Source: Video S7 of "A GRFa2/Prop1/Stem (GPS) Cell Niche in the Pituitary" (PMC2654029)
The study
The authors examine a small population of pituitary cells carrying the receptor GFRa2 (a Ret co-receptor for Neurturin) in rodents and humans, and purify them to test how they behave under different culture conditions.

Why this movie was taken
It belongs to a comparison of ways of culturing purified GFRa2+ cells (suspension, gelatin with conditioned medium, or directly on feeders). Here the cells were grown for two weeks in stem-cell medium on mitomycin-treated mouse embryonic fibroblasts (MEFs). The GFRa2+ cells are probably from rat; the paper says the spheroid experiments used rat cells and many were repeated in mouse, but does not give the species for this clip. Single panel, apparently unstained transmitted light with relief-like contrast; no fluorescent marker or treatment is stated. No clock, frame interval or scale bar is given. The mouse pointer and small yellow square at top left appear to be screen-recording items.

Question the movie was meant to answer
What does a colony grown this way look like in the living state, and does anything in it or on it move during the recording?

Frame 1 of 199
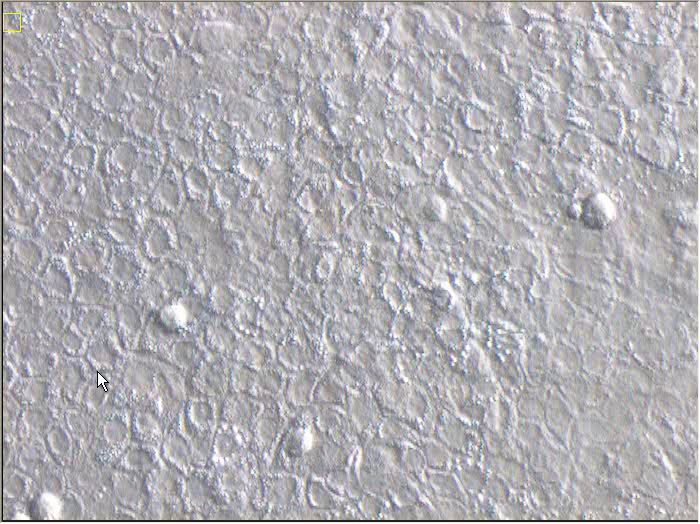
The GFRa2+ pituitary cells have grown into a flat, almost continuous colony that looks epithelial. Most of the field is packed with rounded to polygonal units meeting at raised borders, with granules gathered around smooth centres. Those centres are probably nuclei surrounded by organelles or vesicles, though relief contrast alone cannot settle where each cell ends. Toward one side the packing gives way to smoother, streaked areas, perhaps spread fibroblasts of the feeder layer or flatter colony cells. Mitomycin blocks the feeders from dividing, but they still supply matrix and secreted factors, so the sheet's expansion over two weeks should come mainly from the pituitary cells.

In the gland, GFRa2 is a GPI-anchored receptor that binds Neurturin and signals with Ret. Cells lining the pituitary cleft, a remnant of Rathke's pouch, form an epithelium with progenitor features, and some marginal cells there carry cilia. The recording therefore asks whether a colony attached to feeders keeps an organised, active surface.

A few bright spheres stand proud of the sheet. They could be dying or loosely attached cells, or cells rounded for division. One frame cannot show whether anything is crawling, beating or merely drifting, and no hormone or stem-cell identity can be read from this unstained view.

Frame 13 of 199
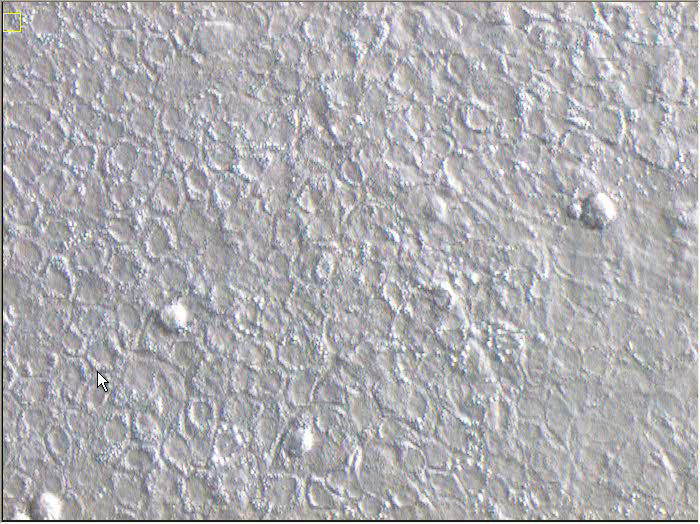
Six or seven small patches of the colony surface are already in rapid motion, probably beating cilia, while the sheet around them holds still. The strongest lies in the granular region midway between the lumpy-looking bright sphere and the ridge of crowded cells. Others lie on the smooth cells either side of a forked ridge beside another sphere, on and near the fainter sphere in the middle, and alone on the far side of the streaked cells. Each is about the width of one cell, and its fine texture changes about three to eight times as much between frames as the typical sheet.

In the rat, the epithelium lining the pituitary cleft includes multiciliated cells [PMC10218750], so some purified GFRa2+ cells may have kept or regained that form. Particles jittering inside swollen cells could shimmer too, and individual cilia are not resolved here.

Elsewhere the cells keep the same neighbours and outlines, and none visibly crawls, divides or leaves the layer. The raised spheres keep their places, including the one with a small bleb-like companion, so any flow from the active patches does not dislodge them.

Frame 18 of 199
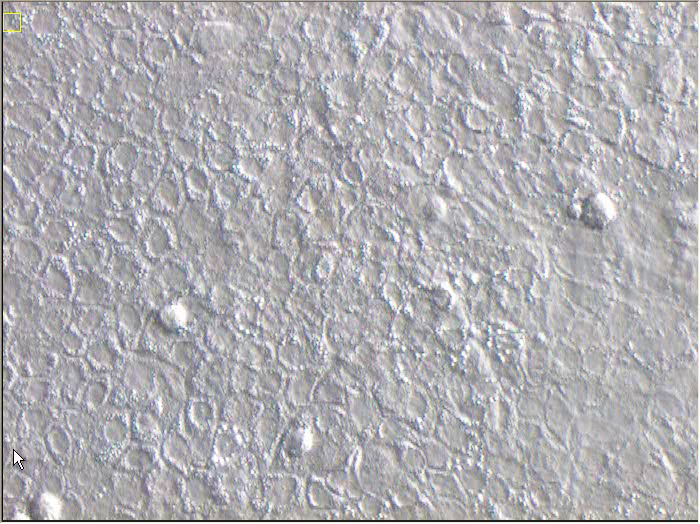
The same scattered patches go on shimmering in place, including the strong one in the granular region and those on the smooth cells beside the forked ridge. This is what cilia rooted in particular cells would do, whereas debris carried by fluid would leave its place. The spheres, including the one with the bleb-like companion, show no comparable activity, so the shimmer does not come simply from bright relief.

The pointer's smooth glide hints that frames are probably only fractions of a second apart, if this is a live view rather than a replayed time-lapse. On that scale ciliary beating is the kind of movement that can show, because migration, division and junction remodelling take minutes to hours. The stillness of the other cells, which keep their neighbours and borders, therefore says little about whether the colony is growing.

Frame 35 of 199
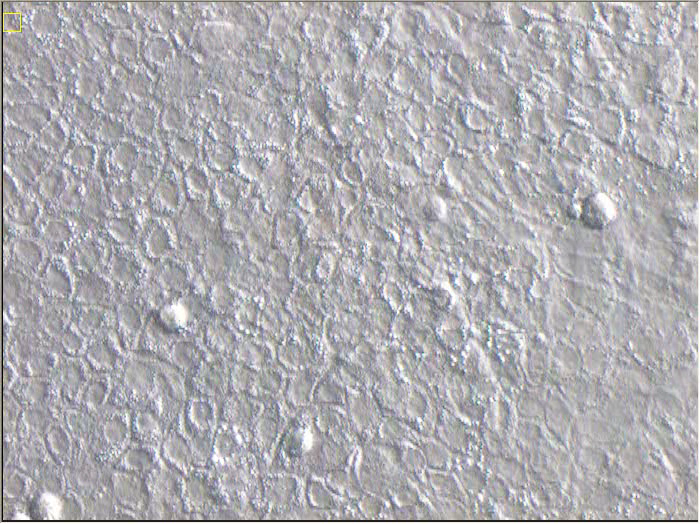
The active patches keep moving while the cells beneath and around them hold their places, as expected if the motion is at the cell surface rather than a contraction of the cell body. Within a patch the texture has almost no likeness to itself from one frame to the next. The motion is therefore probably too fast for this recording to follow, and no beat frequency can be read from it. In mouse airway and brain ventricle, cilia beat at about 4 to 52 times a second [PMC9178357].

The spheres test how far the effect reaches. One patch lies on the fainter sphere near the middle, whose face shimmers although the sphere does not travel. It may be a ciliated cell bulging from the sheet, or a body brushed by cilia. The sphere with the bleb-like companion has no active patch on it and stays where it was. Beating here is thus local, and strong transport of the spheres is not seen.

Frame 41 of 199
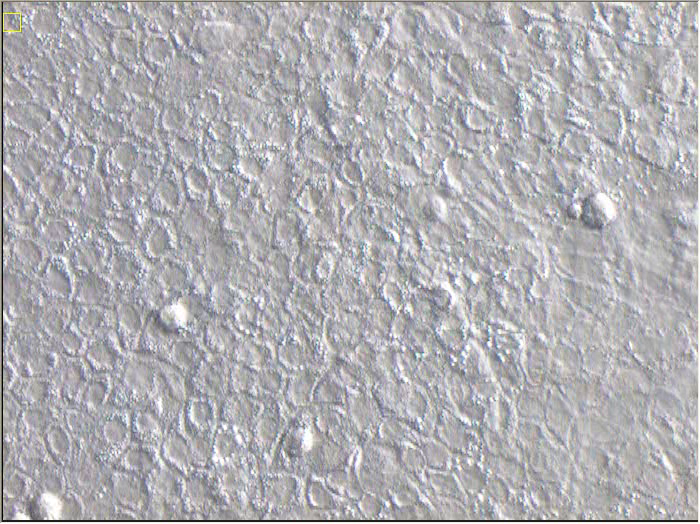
The colony remains an attached sheet with activity confined to the same few patches. The smooth cells between one bright sphere and the forked ridge, and the smooth cell just beyond that ridge, still shimmer, while the forked ridge between them stays sharp and motionless. That contrast places the movement on individual cells, with no shared tugging of the layer.

Away from the patches the cells keep the same neighbours and borders, and none rounds up, divides or leaves. In the densely packed region, the granules keep their rings and short rows around the same smooth centres, with no cluster travelling across a cell. The small body beside the large sphere looks more sharply separated now, but both stay in place and their outlines vary with image sharpness. This is not evidence that a bleb is growing or pinching off, or that cilia are turning the pair.

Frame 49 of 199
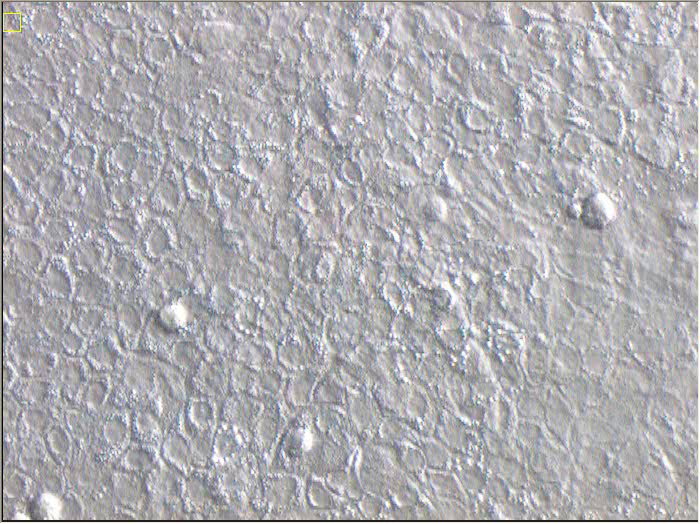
The scattered patches keep shimmering, most strongly in the granular region, while the rest of the colony holds still: its cells keep their neighbours, and none divides, spreads or detaches. The raised, elongated ridge in the densely granular region, perhaps a spindle-shaped cell or a fold where cells crowd together, keeps its shape and the beads beside it. It neither twitches nor shortens, so contraction is not what drives the nearby motion, and cilia remain the likelier cause.

The smoother area below the sphere with its small companion shows rounded to polygonal outlines more clearly in this frame, most likely because the image is sharper there rather than because borders have just formed. Some of it is therefore probably flatter, less granular colony cells continuous with the packed sheet, rather than bare feeder layer. None of the active patches lies in that area. The streaked part nearer the sphere could still be fibroblasts, and only a marker could separate the two.

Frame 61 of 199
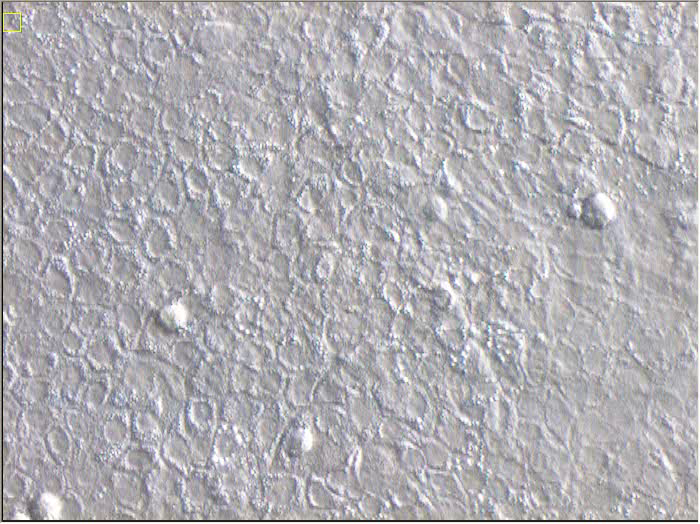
The patches of rapid surface motion persist in the same cells. The isolated one on the far side of the streaked cells is especially clear, shimmering over a low-relief spot among motionless neighbours. The granule texture also shifts slightly in the current frame, but across the whole field at once, as a change in image quality would; the shimmer in the patches continues between such steps.

The quiet cells show how varied the sheet is. Below one bright sphere, a broad, smooth cell with curved streaks, perhaps a well-spread cell with actin bundles or a feeder fibroblast, keeps its shape among smaller granule-ringed neighbours and carries no shimmer. Nearby, one cell has a ring of unusually large, bright beads that hold their places; they are probably lipid droplets or vacuoles, and could mark a stressed or ageing cell. That cell neither blebs nor shrinks, so nothing here shows it dying. A smooth surface alone therefore does not make a cell active.

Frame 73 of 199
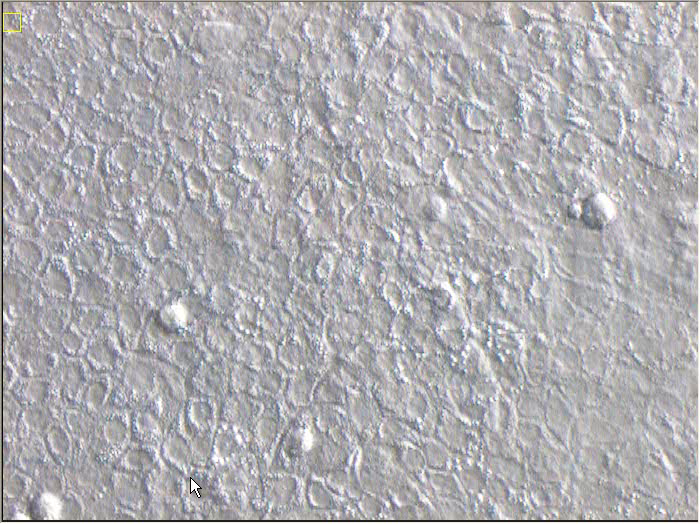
The active patches keep beating in place, and the granular-region patch still changes the most. None has widened, moved or started on a new cell, so activity looks like a lasting property of particular cells rather than a wave passing over the sheet. The remaining cells keep their neighbours, and none divides, detaches or spreads. A short row of beads between two smooth-centred cells keeps its place, so no vesicle transport shows there.

One detail bears on why the lumpy sphere stays put. A thin, straight line runs from beside this bright sphere in the packed region to the edge of the broad, streaked cell, and it neither bends nor shortens. It is probably a cell border or a taut process, and it might help tether the sphere, though it could simply pass beneath it. The nearest active patch is also several cells away. A sphere held that way, and that far off, would be a poor detector of ciliary flow.

The pointer now rests near the cell ringed with large beads, but neither that cell nor its immediate neighbours shows beating or contraction.

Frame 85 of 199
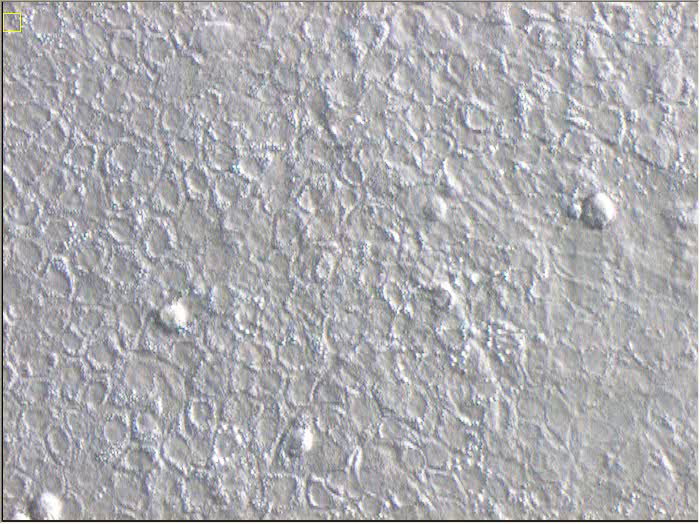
The same cells go on shimmering, while the rest of the colony keeps its arrangement: no cell divides or detaches, and the spheres stay seated, including the one beside the thin straight line, which neither bends nor pulls. The granule rings look softer in the current frame, but this comes as one abrupt step across the whole sheet, probably the video compression refreshing rather than cells acting in unison. The patches differ from that: they change frame after frame between such steps.

This contrast helps interpret the quiet cells. Small granules in living cells normally jitter by thermal motion and motor-driven transport, yet little is visible outside the patches, perhaps because the recording discards such faint movement. My earlier suggestion that cytoskeleton and crowded cytoplasm hold the granules in place therefore has little support from this clip. The motion in the active cells is large enough to survive, which fits vigorous cilia better than ordinary granule jitter. Cells with sparse or weak cilia could still be among those that look still.

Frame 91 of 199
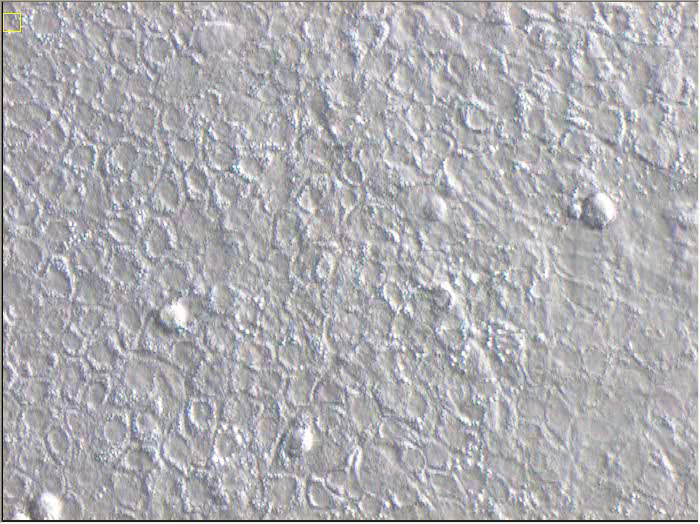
The active patches keep shimmering, the weakest of them a small one close to the fainter sphere. Their strengths differ about twofold, which could reflect how many cilia each cell carries, how they face the viewer, or focus; the clip cannot tell these apart.

Around the lumpy bright sphere the packed cells are quiet by comparison. The sphere stays seated beside its thin straight line, and its outline varies slightly without a consistent direction, so this is neither blebbing nor rotation by cilia. A short row of beads nearby stays between the same cells, and the neighbouring cell with a thick, crescent-shaped edge neither closes nor shifts it. That crescent could be organelles gathered to one side of the nucleus, but relief contrast brightens slopes facing one way, so it is not good evidence of cell polarity. Elsewhere too, no cell divides, spreads or detaches.

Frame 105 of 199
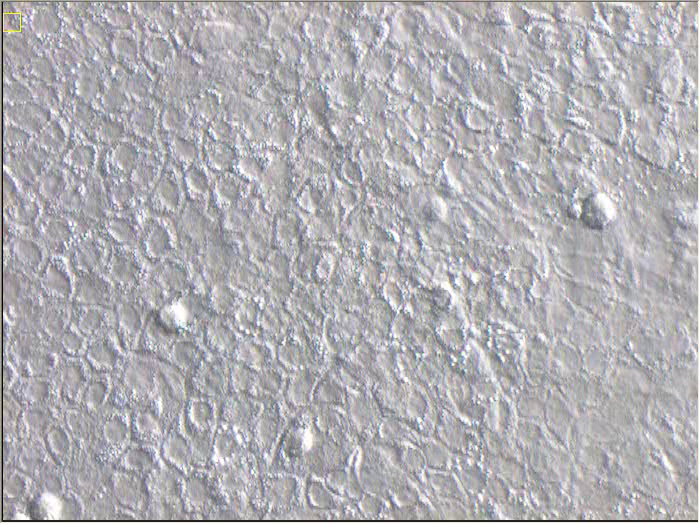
About halfway through, the same few cells are still in rapid surface motion and the rest of the colony is still. Nothing suggests the patches are fading, so whatever drives them is sustained over this recording, as cilia powered by dynein would be. The other cells keep their neighbours, and the broad, streaked cell in the packed region holds both its outline and its internal streaks, so it shows no contraction.

The bright sphere above that cell has an uneven, lumpy face, which would suit a dying cell with blebs or a small clump of debris better than a smoothly rounded mitotic cell. Its lumps neither swell nor retract beyond the flicker in its outline. Blebs in other cells usually grow and shrink over tens of seconds to minutes, so a short clip cannot decide between these. Nor does the sphere rock or turn, so the beating patches, several cells away, do not visibly move it.

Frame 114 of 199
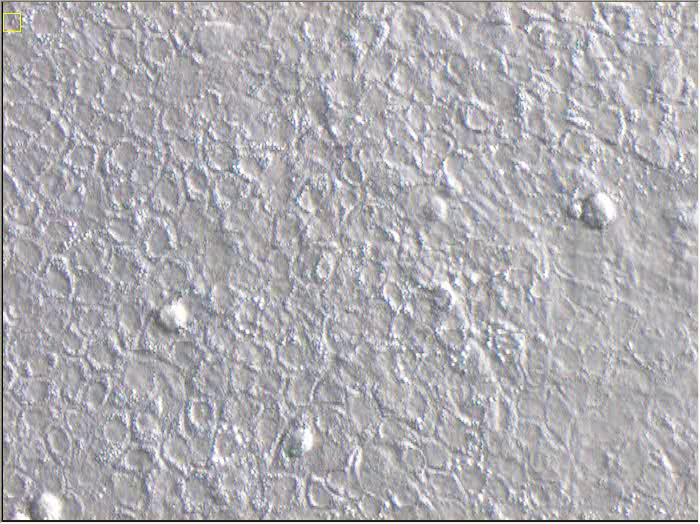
The active cells continue to shimmer, the granular-region patch most strongly, over a motionless sheet: the other cells keep their neighbours, none divides, spreads or detaches, and the spheres do not travel. The lumpy sphere in the packed region alters no more than it flickers from frame to frame, so neither blebbing nor turning is shown. The shimmer on the fainter sphere remains the only sphere-linked activity.

The quiet packed cells help with the anatomy. One has a smooth, rounded centre edged by granules, with a second curved contour outside it and a gap between the two. The inner ring is probably organelles around the nucleus and the outer arc the cell's own margin, or a neighbour's. Some outlines I earlier took as cell borders may therefore be perinuclear granule rings, with the true junctions lying in the low-relief spaces between. A junction or nuclear stain would be needed to settle this, and to tell whether each active patch covers one whole cell.

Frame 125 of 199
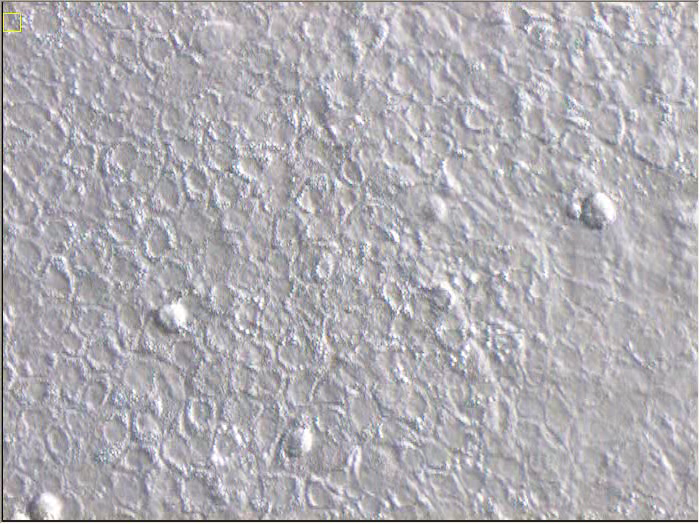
The active patches keep shimmering through this interval, while the other cells keep their neighbours, none divides, spreads or detaches, and the spheres stay seated. The granules begin to look softer in the last frames, across the whole sheet at once. This is probably the focus starting to shift rather than a change in the cells.

One quiet cell in the packed region has a compact patch of beads to one side of its smooth centre, and that patch neither spreads nor shifts. If the smooth centres are nuclei, typically around 10 micrometres wide, the beads are probably about a micrometre across. Hormone granules in pituitary cells are generally a few hundred nanometres or less, so these beads are more likely lipid droplets, lysosomes or other large vesicles. Their abundance is therefore not evidence that the cells have become hormone-secreting, and a lipid or hormone stain would be needed to test that.

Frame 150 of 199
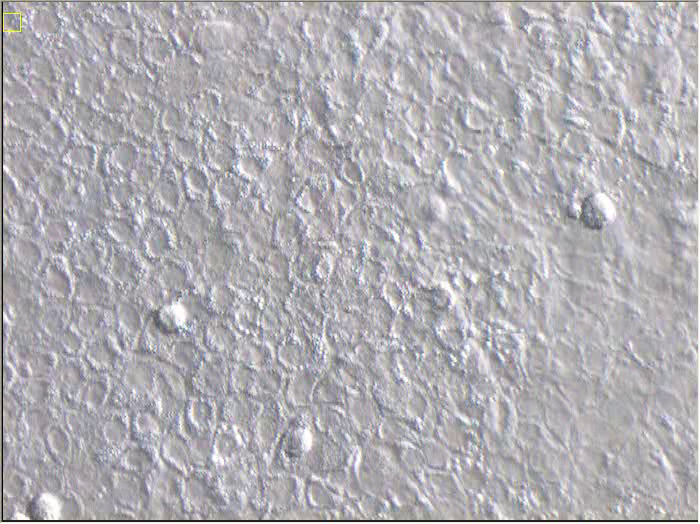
The colony keeps its arrangement over this longer interval, and the same patches stay in motion even as the focus shifts: the whole sheet softens, partly sharpens and softens again. Because the shimmer stays confined to the same cells throughout, refocusing does not explain it. No other cell divides, spreads or detaches, and the spheres stay seated.

The sheet's make-up says more about growth than its stillness does. Only about half a dozen raised spheres sit among what look like a couple of hundred cells, and at least one is too lumpy to suit mitosis. In many cultures that divide about daily, mitosis lasts around an hour, so a few per cent of cells would be rounded at any moment. The count is therefore compatible with slow division, perhaps because crowding restrains it, but it cannot establish it. In other epithelia multiciliated cells have left the cell cycle, so the few active cells here probably do not contribute to growth. A mitotic or proliferation marker would be needed, as dividing cells in a tight sheet can be hard to spot.

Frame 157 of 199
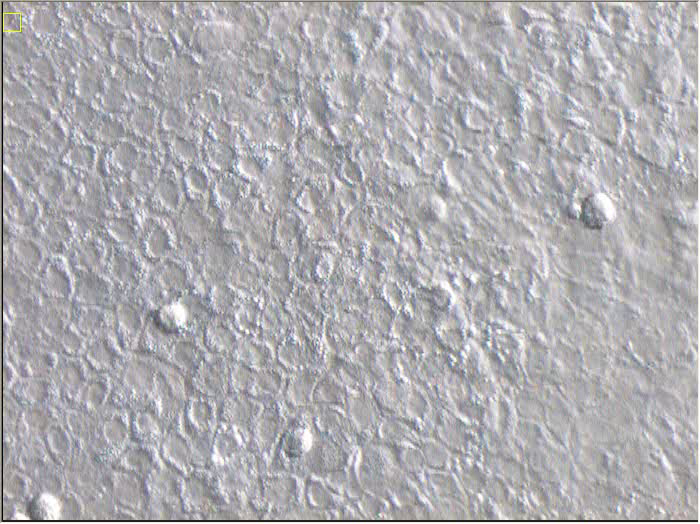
The same few cells keep shimmering and the rest of the colony does not visibly change. No cell divides, spreads or detaches, and the lumpy sphere stays seated beside its thin straight line. The granule rings around it keep their places, so there is no contraction or transport there.

The sheet's flatness is informative in itself. In other pituitary cultures, folliculostellate cells can form domes, where a sealed epithelium pumps ions and water beneath itself and lifts off the dish. No such blister is evident here: most of the packed cells lie near one focal plane. These cells may not be pumping fluid that way, or the layer may be too leaky or too well anchored to the feeders to lift. Softer focus in the smoother area could hide a shallow rise, and a test of junction tightness would be needed to tell these apart. Moving cilia, if that is what the patches are, would mark an upper surface facing the medium, as an epithelium needs for such one-way transport.

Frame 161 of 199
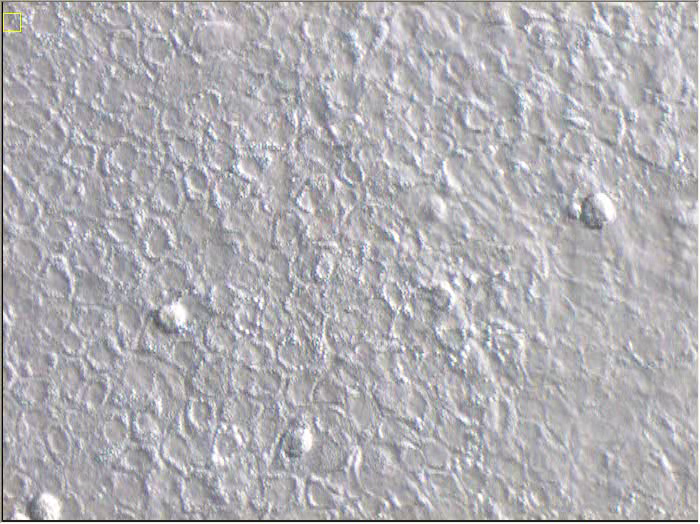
The active patches keep shimmering while the other cells keep their neighbours; none divides, spreads or detaches, and the lumpy sphere stays seated beside its straight line. Its edge and the nearby bead rings vary only as much as they flicker between frames, so contraction and transport of the spheres remain unseen.

The packed cells here also qualify my reading of their smooth centres as nuclei. In other cultured cells under relief contrast, nuclei often show one or more nucleoli, the sites of ribosome assembly, as distinct inner bumps. Most centres here look plain, and only a few near the broad, streaked cell have a faint inner contour. The ring of granules around each centre still suits a nucleus best, and compression could easily erase nucleoli, but some centres may be large vacuoles or granule-free cytoplasm. A DNA stain would settle it. It would also bear on the smooth active cells by the forked ridge, where particles jittering in a large vacuole are the main alternative to cilia.

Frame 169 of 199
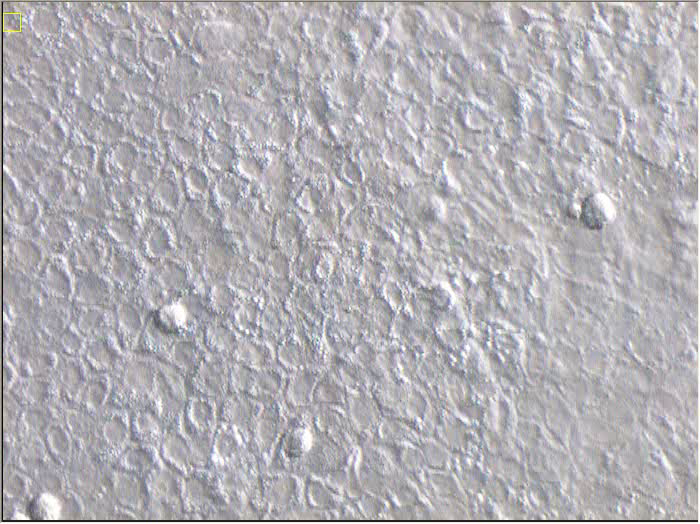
The same cells shimmer as strongly as before, with the granular-region patch and the smooth cell beyond the forked ridge the most active. The other cells keep their neighbours, none divides, spreads or detaches, and the lumpy sphere stays seated beside its straight line. The cell ringed with large beads neither shrinks nor blebs. The slightly softer granules in the current frame affect the whole sheet, so they are separate from the local shimmer.

The colony's flat form explains why beating looks like this. An epithelium attached to feeders normally turns its apical side, where motile cilia grow, toward the medium. In the rat gland, GFRa2 itself concentrates at the apical pole of the marginal cells [PMC7543094]. Cilia here would therefore point roughly toward the viewer and show as a patch of shifting texture over the cell. In a spheroid with its apical side outward, cilia at the rim would stand in profile and be easier to recognise. The polarity of these cells is assumed, not shown.

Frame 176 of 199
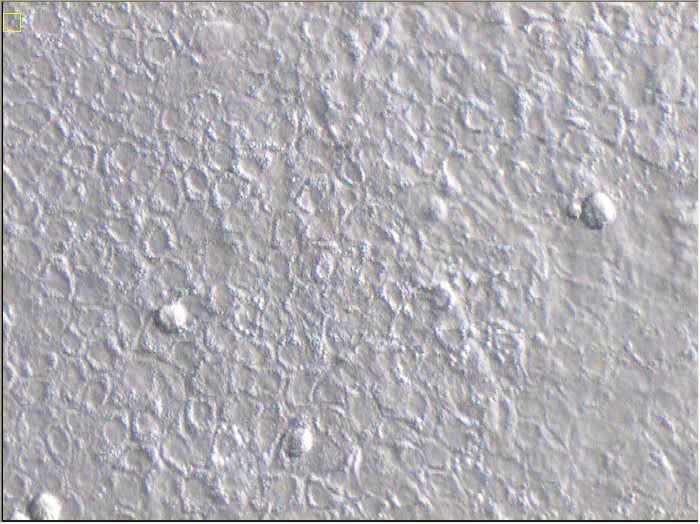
The attached colony holds its arrangement, and the same few patches continue their rapid surface motion. Beyond the sphere with the small companion, a faint, soft-edged body at the limit of the view keeps its place over the smoother area. It is probably a raised or out-of-focus cell, and it neither drifts nor rocks, so it gives no sign of flow.

With no loose body travelling over the sheet, the active patches show that some cell surfaces move but not that they drive a current. In an epithelium that transports fluid, many ciliated cells beat in a common direction. Here the active cells are few and mostly far apart, so any flow may be weak and local, or there may simply be no free particles nearby to reveal it. Added beads would test this. In the packed region, granules and the lumpy sphere keep their places.

